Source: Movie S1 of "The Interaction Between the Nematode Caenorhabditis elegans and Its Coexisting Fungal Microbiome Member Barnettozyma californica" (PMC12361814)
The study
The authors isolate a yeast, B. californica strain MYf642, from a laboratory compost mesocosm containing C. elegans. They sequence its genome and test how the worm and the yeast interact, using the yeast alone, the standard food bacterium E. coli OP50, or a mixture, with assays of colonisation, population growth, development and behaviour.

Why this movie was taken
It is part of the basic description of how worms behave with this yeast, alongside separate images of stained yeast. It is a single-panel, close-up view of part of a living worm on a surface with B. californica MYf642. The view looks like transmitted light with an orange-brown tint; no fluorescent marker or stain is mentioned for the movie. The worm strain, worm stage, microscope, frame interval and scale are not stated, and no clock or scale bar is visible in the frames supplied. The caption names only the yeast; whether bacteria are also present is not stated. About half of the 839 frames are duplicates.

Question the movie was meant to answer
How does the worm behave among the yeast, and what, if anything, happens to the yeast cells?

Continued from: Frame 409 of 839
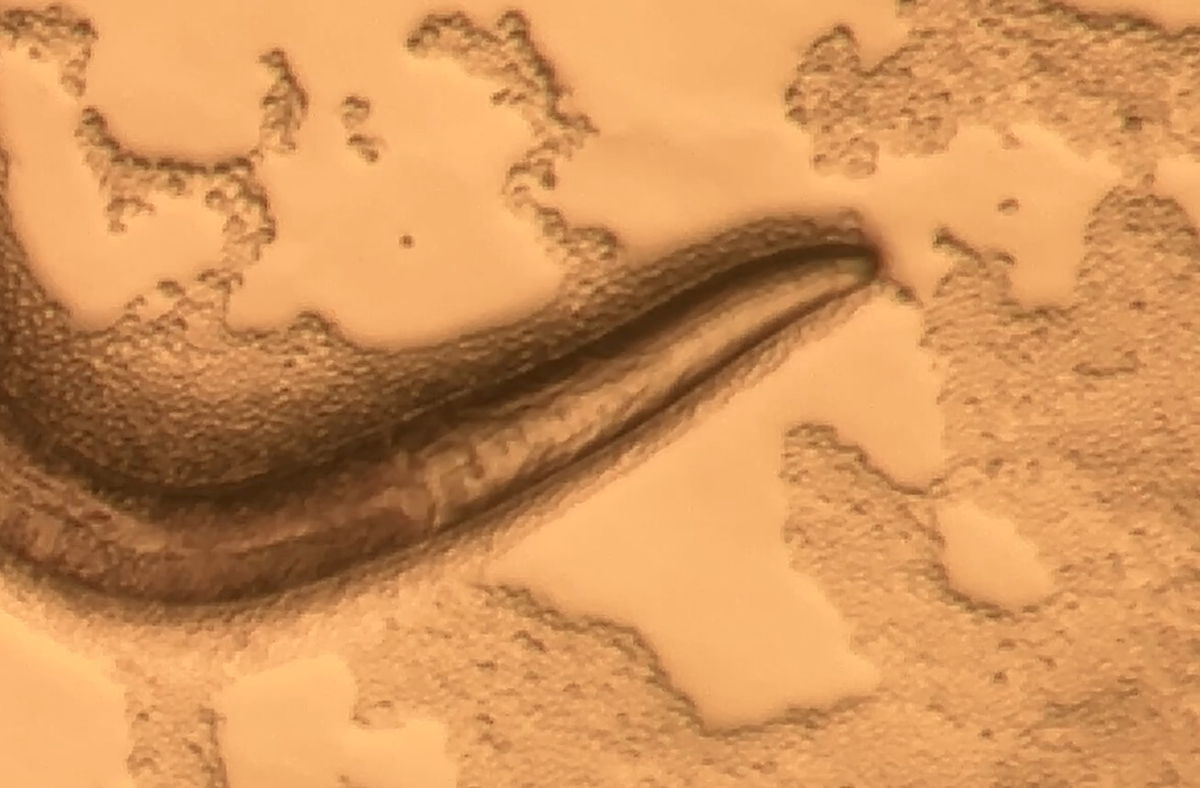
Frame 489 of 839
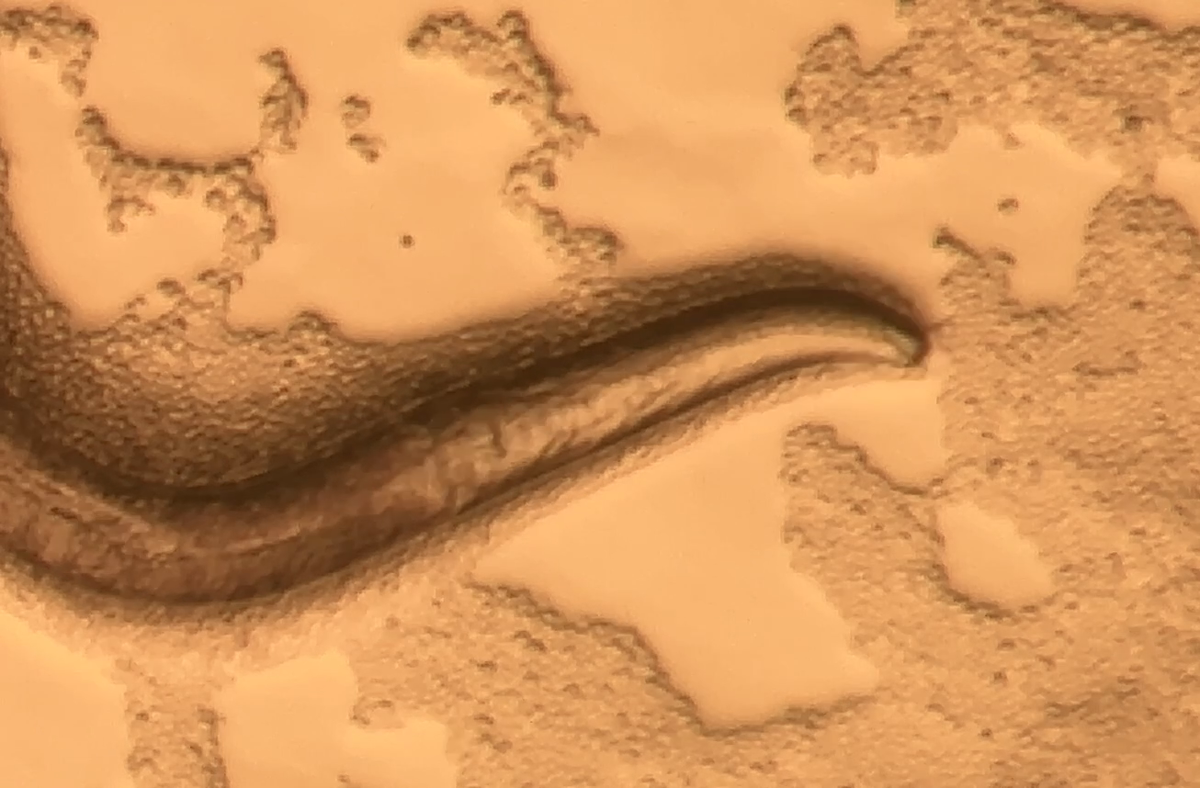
The worm works its mouth over the small clump, then turns to a series of search strokes while slowly resuming forward travel. Its head swings back toward the yeast-rich flank, curls sharply the other way, eases straighter as it extends, and curls away again until the mouth end meets the lawn edge. The pharynx–intestine boundary barely moves during the first curl, then advances, ending about a third of a body width ahead. This suggests that head and neck muscles bend first, with the body-wall crawling wave probably adding propulsion afterward. The grinder keeps cycling, now slightly faster than once every six frames.

The clump is taken apart at the mouth. On contact it spreads into the liquid between the tip and the lawn, its cells jostle against the mouth end through two or three pumps, and when the head pulls away only a nub at the lawn edge remains. This is among the movie's best opportunities for feeding, although cells also cling to the rim as the head leaves, so film capture and swallowing cannot be separated. With the bend now reversed, the packed yeast lies along the outer side of the head and curves toward the tip. The neighbouring lawn and lone cells hold their places, and no yeast breakage is visible.

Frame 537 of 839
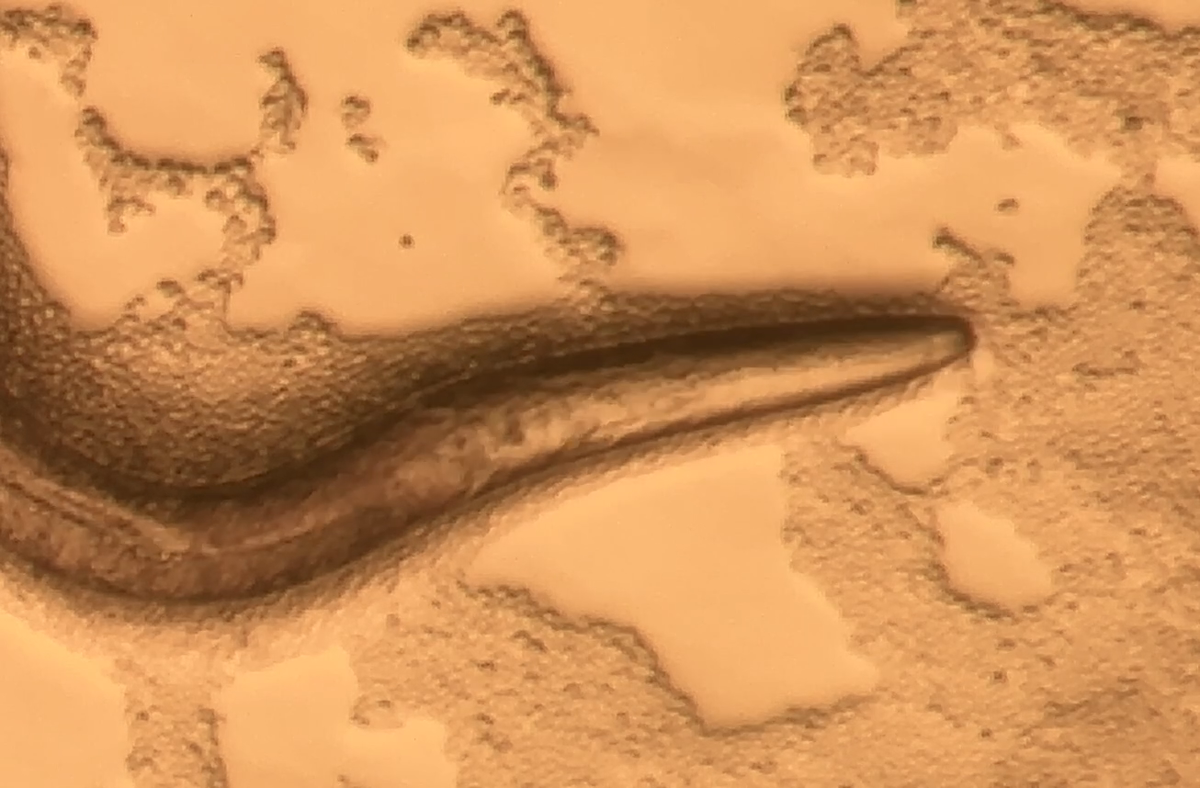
The worm sweeps its head through a full search cycle while it keeps creeping forward. The head straightens, curls away from the yeast-rich flank until the mouth end dips toward the bare pocket beside the lawn, then straightens quickly with the tip touching the lawn edge. The pharynx–intestine boundary gains about a quarter of a body width, a pace no slower than before, so the longer reach comes from both crawling and unbending. Head and neck muscles are probably cycling faster than the body wave, letting the mouth sample different parts of the lawn edge as the body edges up behind it. The grinder completes some eight or nine turns in this one head cycle and a half, so pumping continues wherever the mouth points.

As the curl deepens and the head then straightens, the neck settles outward, and its thin fringe of film-bound yeast meets the tip of the narrow patch there. This closes one end of the cleared passage, leaving a small enclosed pocket. The patch stays in place, so this contact has bridged cells rather than stripped them. The packed yeast on the opposite flank follows the head, while distant clusters stay put. Repeated contact by a pumping mouth still produces no visible swallowing or yeast breakage.

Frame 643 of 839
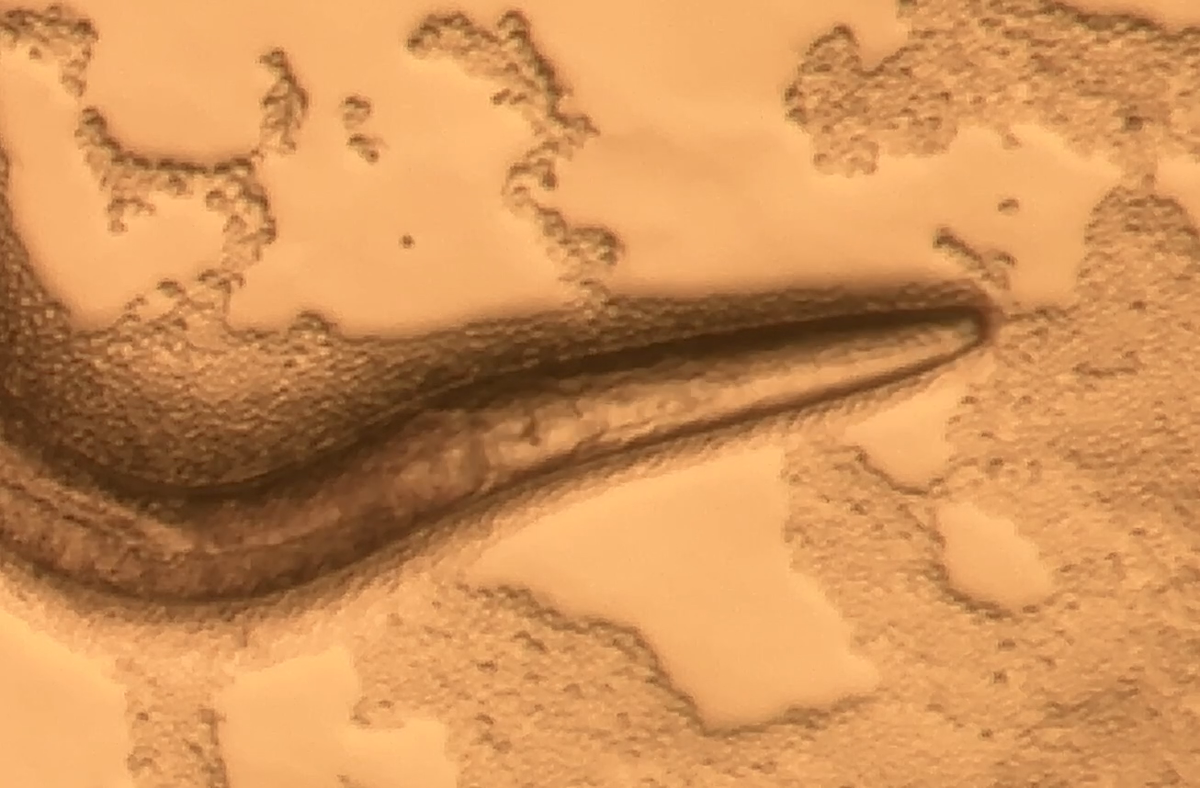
The worm now nearly stops crawling at the lawn edge and narrows its search to short strokes of the foremost head. The mouth end rocks between dipping away from the yeast-rich flank and cocking toward it about four times, while the neck hardly changes shape and the pharynx–intestine boundary advances by only about a seventh of a body width. In *C. elegans*, head muscles have their own motor innervation and can bend the nose without driving a crawling wave, so this is probably local foraging during very slow forward creep. The pharynx does not slow with the body: the grinder turns about once every 5.6 frames, so the worm is pumping continuously with its mouth against yeast, as expected of a worm dwelling to feed.

These small strokes still thin the yeast. The cells linking the ragged projection to the lawn hold through the first two dips, thin over the third, and are gone after the deep cock that follows, leaving the projection as a nearly isolated clump beside the tip. Their neighbours join the packed band along the flank, so many were probably drawn into the head's liquid film; the mouth is close enough that some could have been eaten. The yeast bridge at the neck persists, and no individual swallow is visible.

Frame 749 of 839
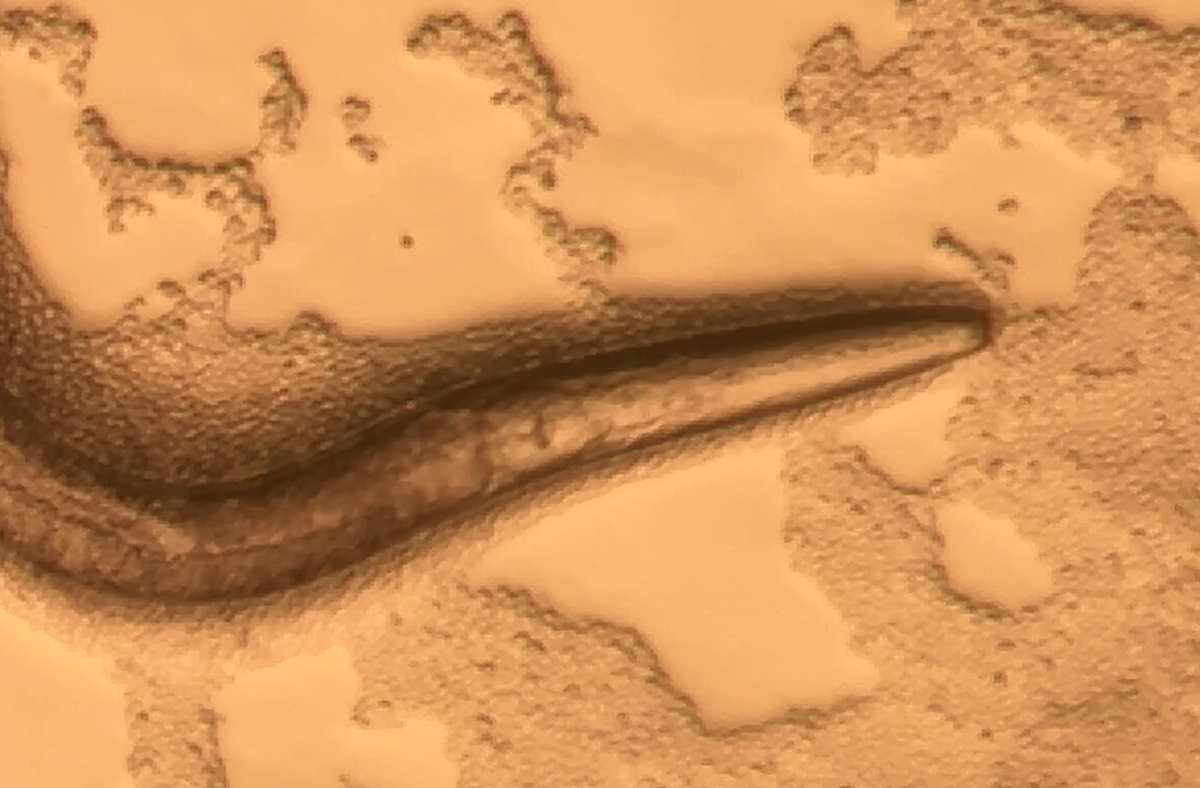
The worm holds its place at the lawn edge and feeds or tries to feed there: crawling has almost stopped, yet the pharynx pumps without a break. The grinder bar tips and springs back about once every 5.6 frames, some nineteen turns in this interval, the posture and rhythm of a worm dwelling on food. The foremost head makes four similar back-and-forth strokes, cocking toward the yeast-rich flank and dipping away about every 25 frames, so each stroke spans four or five pumps. The neck keeps its shape and the pharynx–intestine boundary gains less than a tenth of a body width. Alternating contraction of head muscles on opposite sides probably drives these strokes, while the body-wall wave behind stays largely idle.

Unlike the previous strokes, these leave the yeast almost unchanged. The isolated clump beside the tip, the lawn edge ahead and the neck bridge all persist, while the packed, film-bound cells simply follow the head. The head's liquid film has probably already taken the loosely held cells within reach. Steady pumping with so little loss from the lawn argues against rapid removal of whole cells here, though loose cells from the film, smaller particles or a few yeast could still be going in.

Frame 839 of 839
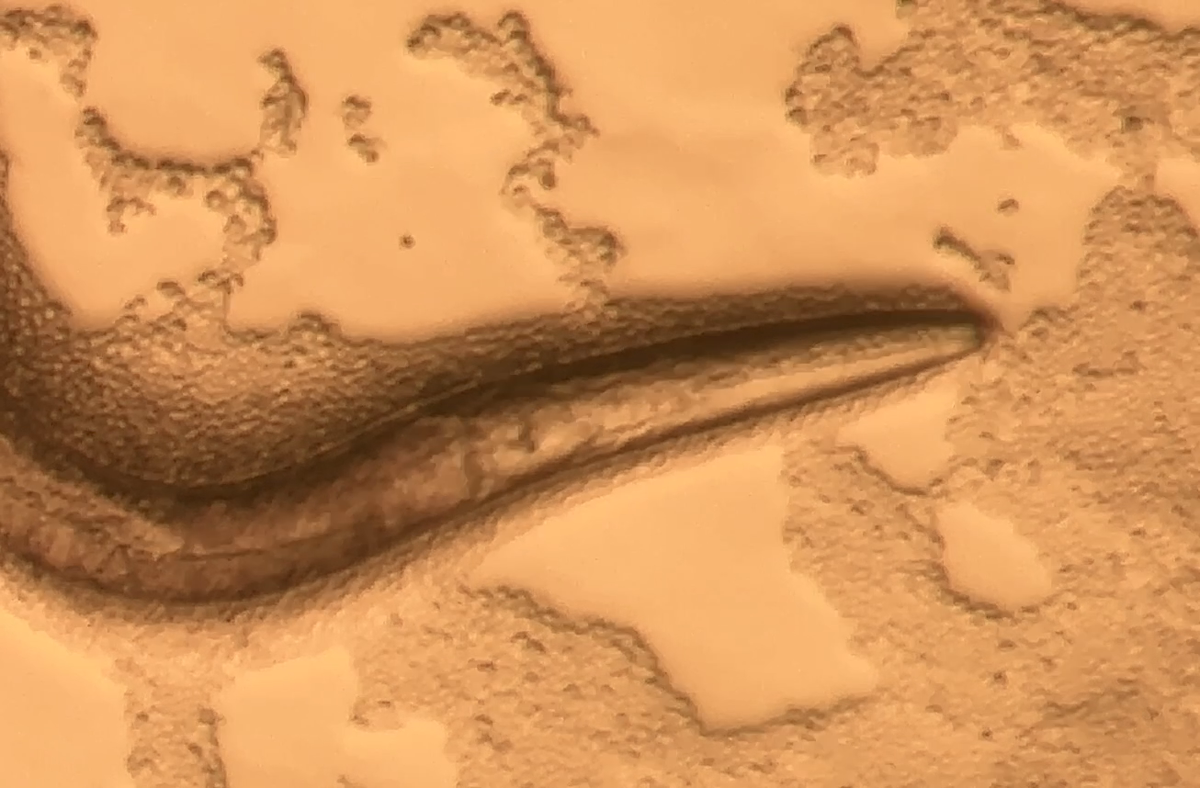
The worm keeps sampling and pumping at the lawn edge, with one brief backward step before its strokes shrink. The mouth end dips away from the yeast-rich flank, then cocks deeply toward it as the whole head and terminal bulb jerk back by about a quarter of a body width. The worm regains only part of this, dips away again, then makes smaller movements. The step is too abrupt and too far back in the body to be head bending alone, so it is probably a very short reversal. The grinder never pauses, turning about once every 5.6 frames through the step and after it. Pumping while staying put fits dwelling at food.

The isolated clump, neck bridge and wider lawn persist, but the lip at the mouth does not. The deep cock pulls cells away from it and opens a gap, and by the end a bare notch about a quarter of a body width long lies beside the tip. Some of these cells cling to the head's film, and others could have been swallowed. Across the movie, the worm clearly pumps while it gathers and redistributes *B. californica*; the passage of single yeast cells through the mouth, and their breakage in the grinder, remain unresolved.

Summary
*C. elegans* crawls by passing body-wall contractions along its length while head and neck muscles add their own search bends, and its pharynx pumps independently of both. The grinder in the terminal bulb is visible and identifies the head; it rotates and recoils throughout, about once every six frames early on and every 5.6 frames late. Large head strokes recur about every 25–30 frames, four or five pumps each. A liquid film holds the worm to the surface and probably gathers loose *B. californica* by capillary force. The film is inferred; the yeast's movement with the cuticle is seen.

The head first swings toward the yeast-rich flank with little travel (frames 1–17). The worm then creeps forward while bending repeatedly, and nearby lone cells disappear (17–169). It crawls fastest from about 150 to 215, enters the lawn by 197, and breaks through a yeast bridge by 221. By then it has advanced nearly three body widths. It reverses from about 257 to 329, losing about one body width, with yeast around the tip. Head strokes then clear the mouth end, and a small clump is taken apart at the mouth (409–427). Slow forward travel regains most of the lost ground by 537. From 537 to 839, the worm stays at the lawn edge making foremost-head strokes, with one short backward step near 775.

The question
The movie answers the question partly. Behaviour is clear: the worm searches with its head, crawls, reverses by about a body width, then lingers at the lawn edge, pumping continuously. The yeast's physical fate is also fairly clear: cells near the worm are gathered, carried, merged or cleared, while distant clusters stay put. Frames 169, 221, 427, 617 and 839 show the loss of the strip's tail, the bridge, the clump, the projection's link and part of the lawn lip. Pumping makes feeding likely, and the pharyngeal lumen opens rhythmically, but no yeast cell is followed through the mouth or seen to break in the grinder. Pumping and lost yeast do not prove intake, because the film also removes cells. The study's companion Movie S2 is captioned as showing ingestion, gut passage and excretion. Lingering cannot establish preference without a comparison food, and bacteria may also be present.

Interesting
1. The worm carries a thick yeast pool in its concave flank and a thinner sleeve elsewhere. External transport could spread the yeast between patches. Local carriage is clear; dispersal is speculative. Test by moving worms to clean agar, counting colonies along their tracks, and comparing washed worms and varied surface wetness.

2. Pumping persists whether the worm crawls, reverses or dwells, and is slightly faster once it lingers (after about 420). This could reflect food sensing at the lawn. *C. elegans* on food usually pumps 200–300 times a minute (PMC11427329), but no rate in real time can be given because the frame interval is unstated. The rhythm is clear; its cause is uncertain. Test with timed recordings of many worms on live yeast, killed yeast, inert beads, OP50 and bare agar, including chemosensory mutants.

3. Steady pumping removes little lawn from 643 to 749, whereas a deep head cock near 780 visibly erodes its lip. Attached yeast may resist suction and need head movement to dislodge it, or may be too large to swallow easily. Confidence is low. Test with labelled yeast of different sizes, high-speed pharyngeal imaging, and counts of intact and broken cells in the gut across worm stages.

